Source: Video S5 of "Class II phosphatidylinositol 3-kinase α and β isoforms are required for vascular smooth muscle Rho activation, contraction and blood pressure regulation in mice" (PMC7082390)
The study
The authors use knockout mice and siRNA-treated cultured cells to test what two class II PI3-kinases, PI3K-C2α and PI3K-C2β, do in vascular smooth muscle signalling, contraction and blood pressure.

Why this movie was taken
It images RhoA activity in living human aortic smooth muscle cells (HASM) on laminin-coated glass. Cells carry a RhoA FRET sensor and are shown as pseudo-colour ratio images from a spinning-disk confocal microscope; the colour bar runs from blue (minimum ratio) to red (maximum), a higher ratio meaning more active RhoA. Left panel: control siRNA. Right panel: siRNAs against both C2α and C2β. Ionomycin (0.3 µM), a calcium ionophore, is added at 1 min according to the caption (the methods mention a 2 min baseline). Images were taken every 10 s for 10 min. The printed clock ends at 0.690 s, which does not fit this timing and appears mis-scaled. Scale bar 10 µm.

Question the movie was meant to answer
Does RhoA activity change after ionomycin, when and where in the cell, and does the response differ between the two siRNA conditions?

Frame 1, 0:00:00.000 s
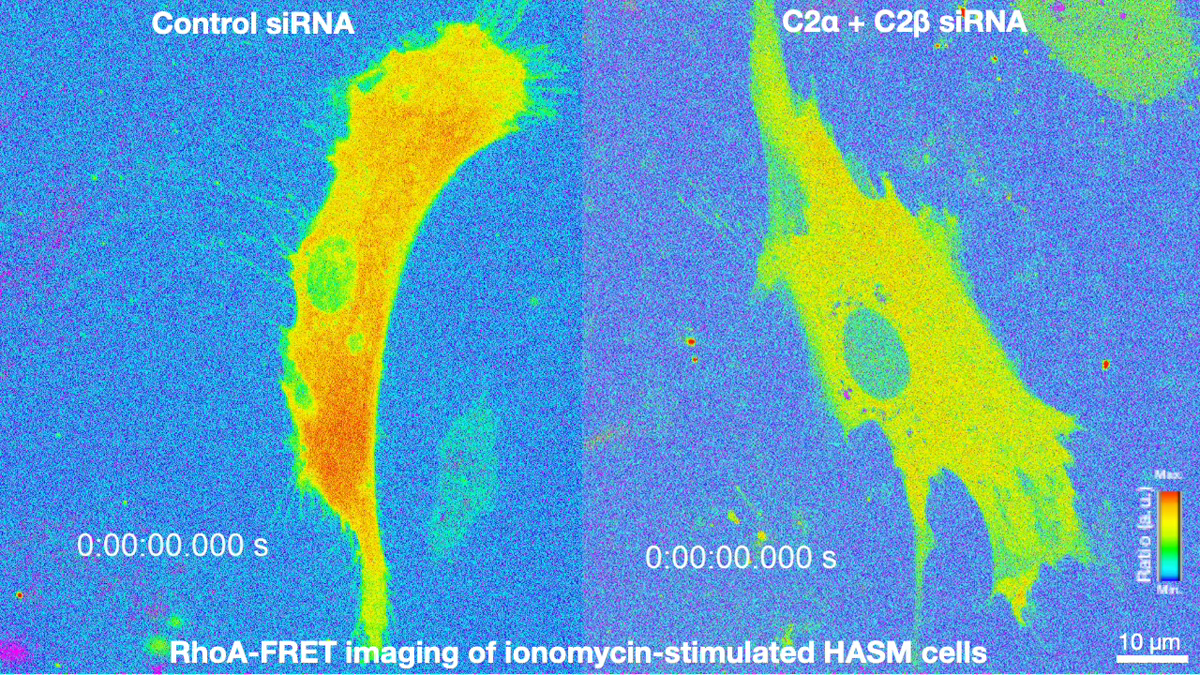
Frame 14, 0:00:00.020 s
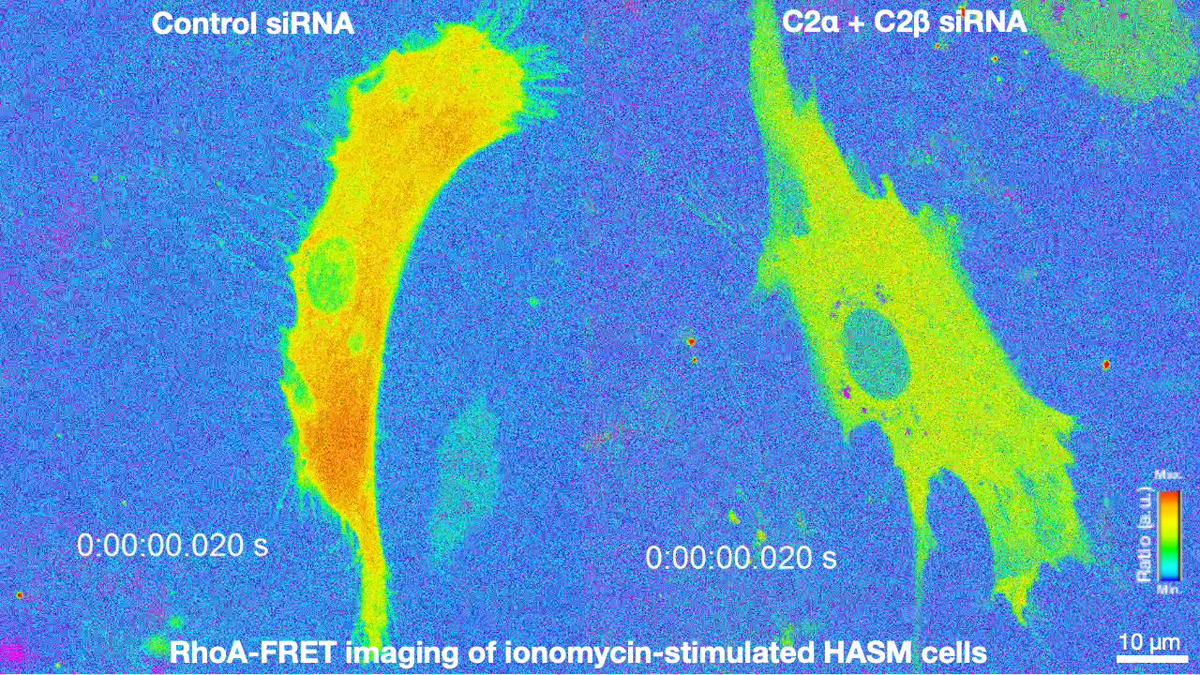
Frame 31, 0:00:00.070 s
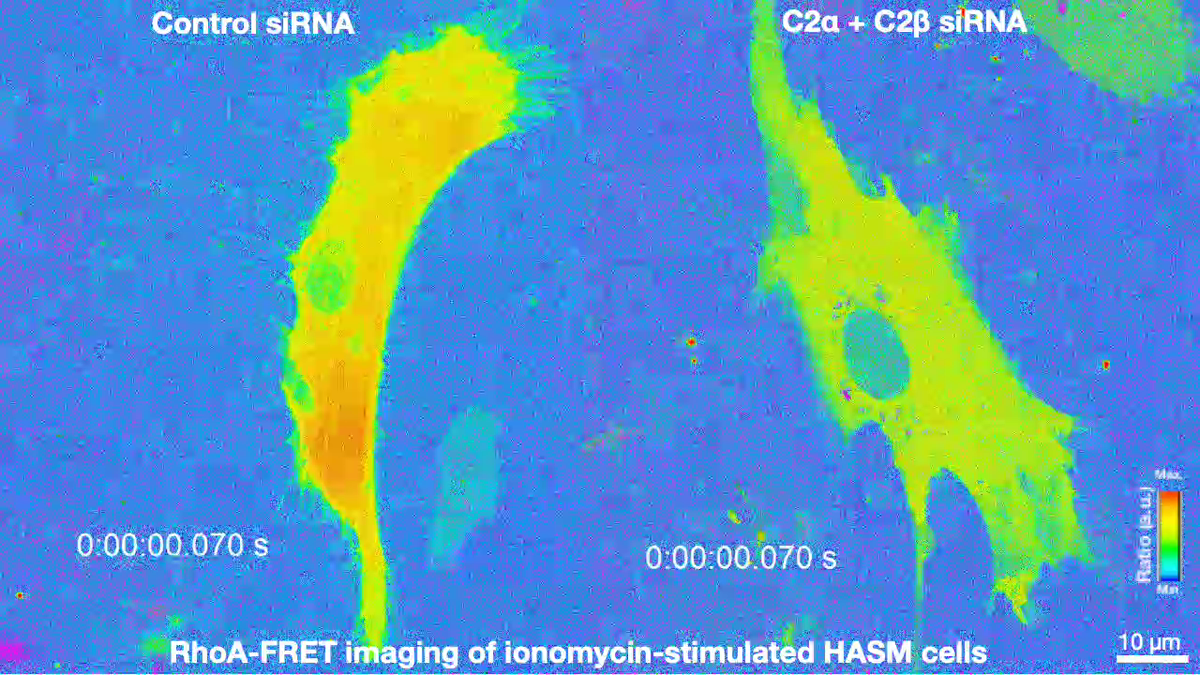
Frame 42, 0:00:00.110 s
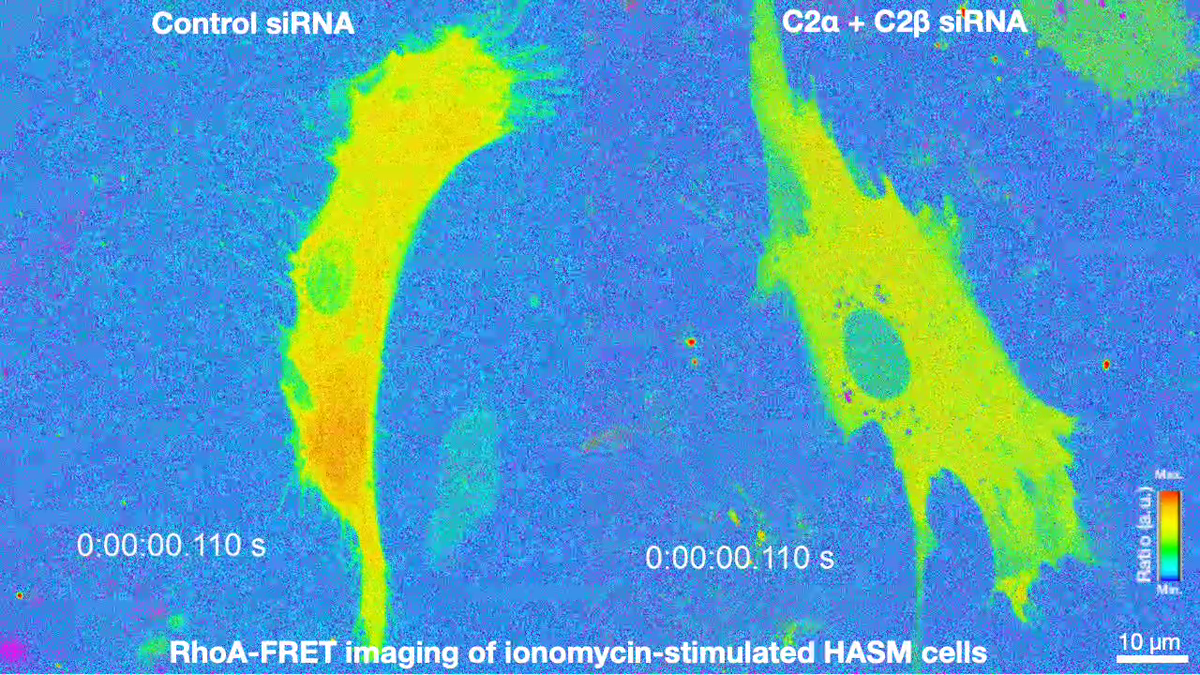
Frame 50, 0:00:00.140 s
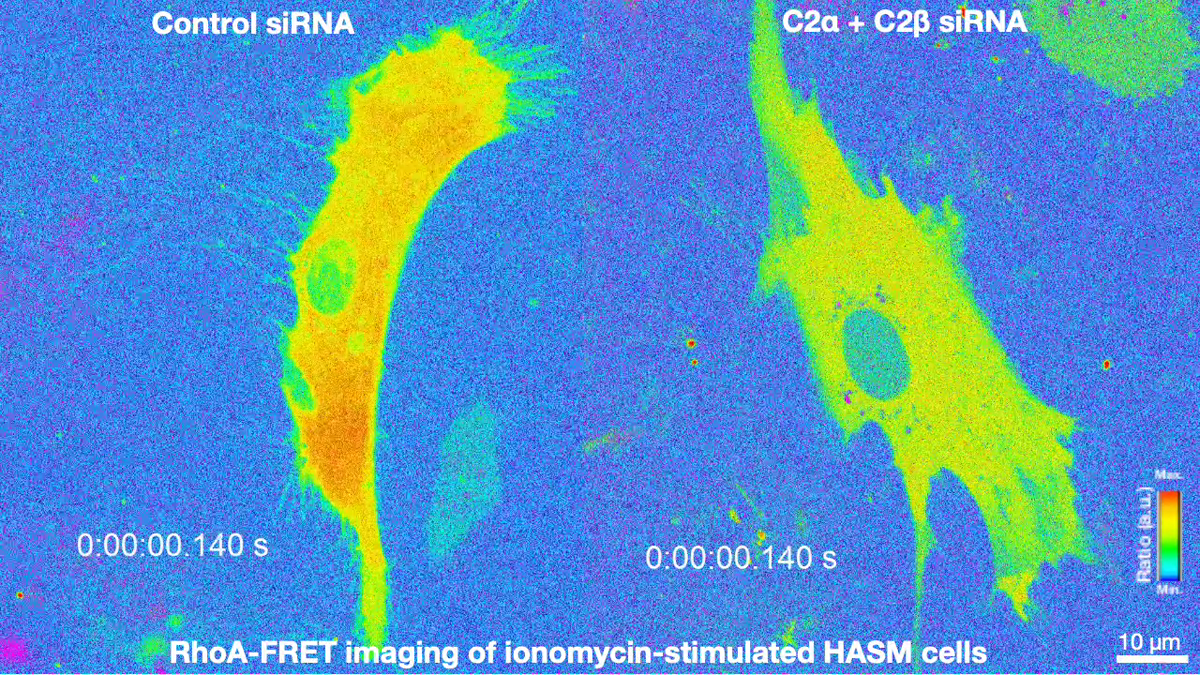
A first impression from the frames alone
A thin low-ratio window in the cell margin enlarges, opens and becomes a notch between two spikes. Frames: a small low-ratio patch lies just inside the margin at the start. It is already longer by frame 44, before any ionomycin effect is plausible. By frames 75-100 it is a lens bounded outside by a thin cytoplasmic strand, with a ratio falling toward background. From about frames 113-138 it looks open to the outside, and it ends as a concave bay between two pointed spikes. The notes do not describe it. Inference: a thin membrane veil between two adhesions thins and gives way as cortical tension rises, leaving an arc pinned at its ends. It would be a local strain gauge showing that tension was building before the stimulus. It also shows that a thinning region can lose ratio without RhoA being inactivated, which bears on how the tail is read.

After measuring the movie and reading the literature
Cell edge stays put while its fringe fades
In one contracting smooth muscle cell, a faint fringe already present at the edge fades in place while the cell body pulls back behind it, so an apparent window bursting open is better read as a fading fringe, although a late break cannot be ruled out.

Said first: the tests that would decide this, a membrane dye, separate FRET channels and an inhibitor, cannot be run, and one I could run, for a film surviving to the end, failed its control. The reading below rests on one patch in one ionomycin-treated control cell.

The first reader saw a dim window in the cell margin that grew, burst and left a notch, and read it as a strain gauge showing tension before the stimulus. The starting patch and final notch are real. The steps between are mostly not as described.

The patch was never enclosed by a complete strand: its upper half meets background directly in the earliest frames. Before the ionomycin label at frames 44-46 its depth is flat, and afterwards it falls more than ten times faster. A thresholded area and the spur do change a little earlier, and the cell loses about 4% of its area, so slight early movement is possible. It does not show that tension was building.

Afterwards the shelf fades smoothly. Its outer step stays within about 4 pixels at all eight times measured while the inner wall recedes 6 to 11 pixels. At frames 132-144, when it was said to be open, the shelf is still clearly above background. Later it sinks to a level I cannot separate from glow, so a late break is not excluded.

The fading is not local. Nucleus and tail fall with the shelf (r = 0.99 and 0.98), and they reach half-fall before cell area does. In the endothelin control cell the lamella halves and the nucleus dims; two edge positions hold, but another retracts about 45 pixels. Neither of two knockdown cells fades clearly.

My best reading, at 60%, is a thin marginal sheet from which the cell body withdraws, with a displayed ratio that sinks toward background as signal is lost. Thinness, adhesion and cause are inferred. The nucleus is not thin, so thickness alone fails; an intensity-dependent ratio, sensor redistribution or true loss of active RhoA must contribute. A global focus shift is disfavoured by stable neighbouring objects, but a lift of this cell is possible.

Fig. 9a displays the patch and notch without comment in the passages read. False ratios at thin edges (PMC8418531) and pinned concave edges (PMC8391736) are known. What is left is one modest example and a caution, shared with the first reader: a fading margin in this movie does not by itself show RhoA switching off.

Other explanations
1. The veil breaks under cortical tension (first reader), about 15%. For: spur contrast falls, final shape is a concave bay, and a surviving film is not shown. Against: smooth fading and a fixed outer step through at least frames 132-144, when it was said to be open. That tension caused any of it is untested.
2. True loss of active RhoA at margin, tail and nucleus, or sensor redistribution, about 15%. For: all three fall together and lead area loss. Against: end values approach background, which equally fits lack of signal. Not separable without raw channels.
3. Focus shift, about 8%. For: nuclear outline sharpens, left fibres dim, dark specks appear in the neighbour. Against: neighbour 0.11-0.13, debris dot about 0.3-0.48 without a trend matching the shelf, body edge width 4-5 px, top-left veil rises 0.05 to about 0.2. A lift of this one cell is not excluded.
4. Display or compression artefact as whole cause, about 1%: fading runs over 100 frames while the body stays bright. It may add to the claimed early growth.
5. Gap without membrane from the start, about 1%: starting plateau 0.4-0.6 is far above wall glow.

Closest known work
Nearest: PMC8418531 (opened in part). Errors in background subtraction and noise create false ratio gradients where cells are thin near the edge. Same: thin margins give unreliable ratios. Differs: static gradients and their correction. Left as new: only one example of a fringe that fades in place during contraction, together with nucleus and tail.
PMC8391736 (opened in part): concave arcs pinned between adhesions, set by line and surface tension. Same: notch shape. Differs: U2OS cells in gels and on micropatterns.
PMC5490010 (opened in part): endothelial tunnels that open by cellular dewetting when actomyosin relaxes. Differs: true through-holes and the opposite mechanical change.
PMC4766498 (opened in part): Rho GTPase sensors in induced protrusion and retraction; the passages read do not show a fixed fading sheet.
PMC2603592 and PMC8942371: search abstracts only.

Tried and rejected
Patch area at a fixed threshold as proof of pre-stimulus growth: the core lies near the threshold and depth is flat.
Residual film as proof of no rupture: withdrawn, because the control bay exceeds modelled glow by almost as much as the pocket does (0.031 against 0.037; fit error 0.018).
Outer step at rows 362-369: partly coincides with a dark speck near (277, 370), so replaced by rows 342-362.
First nuclear boxes missed the nuclei and were replaced.
S6 knockdown normalisation in a check was invalid; replaced by raw index in a check, where the 'body' box also missed the cell and is ignored.

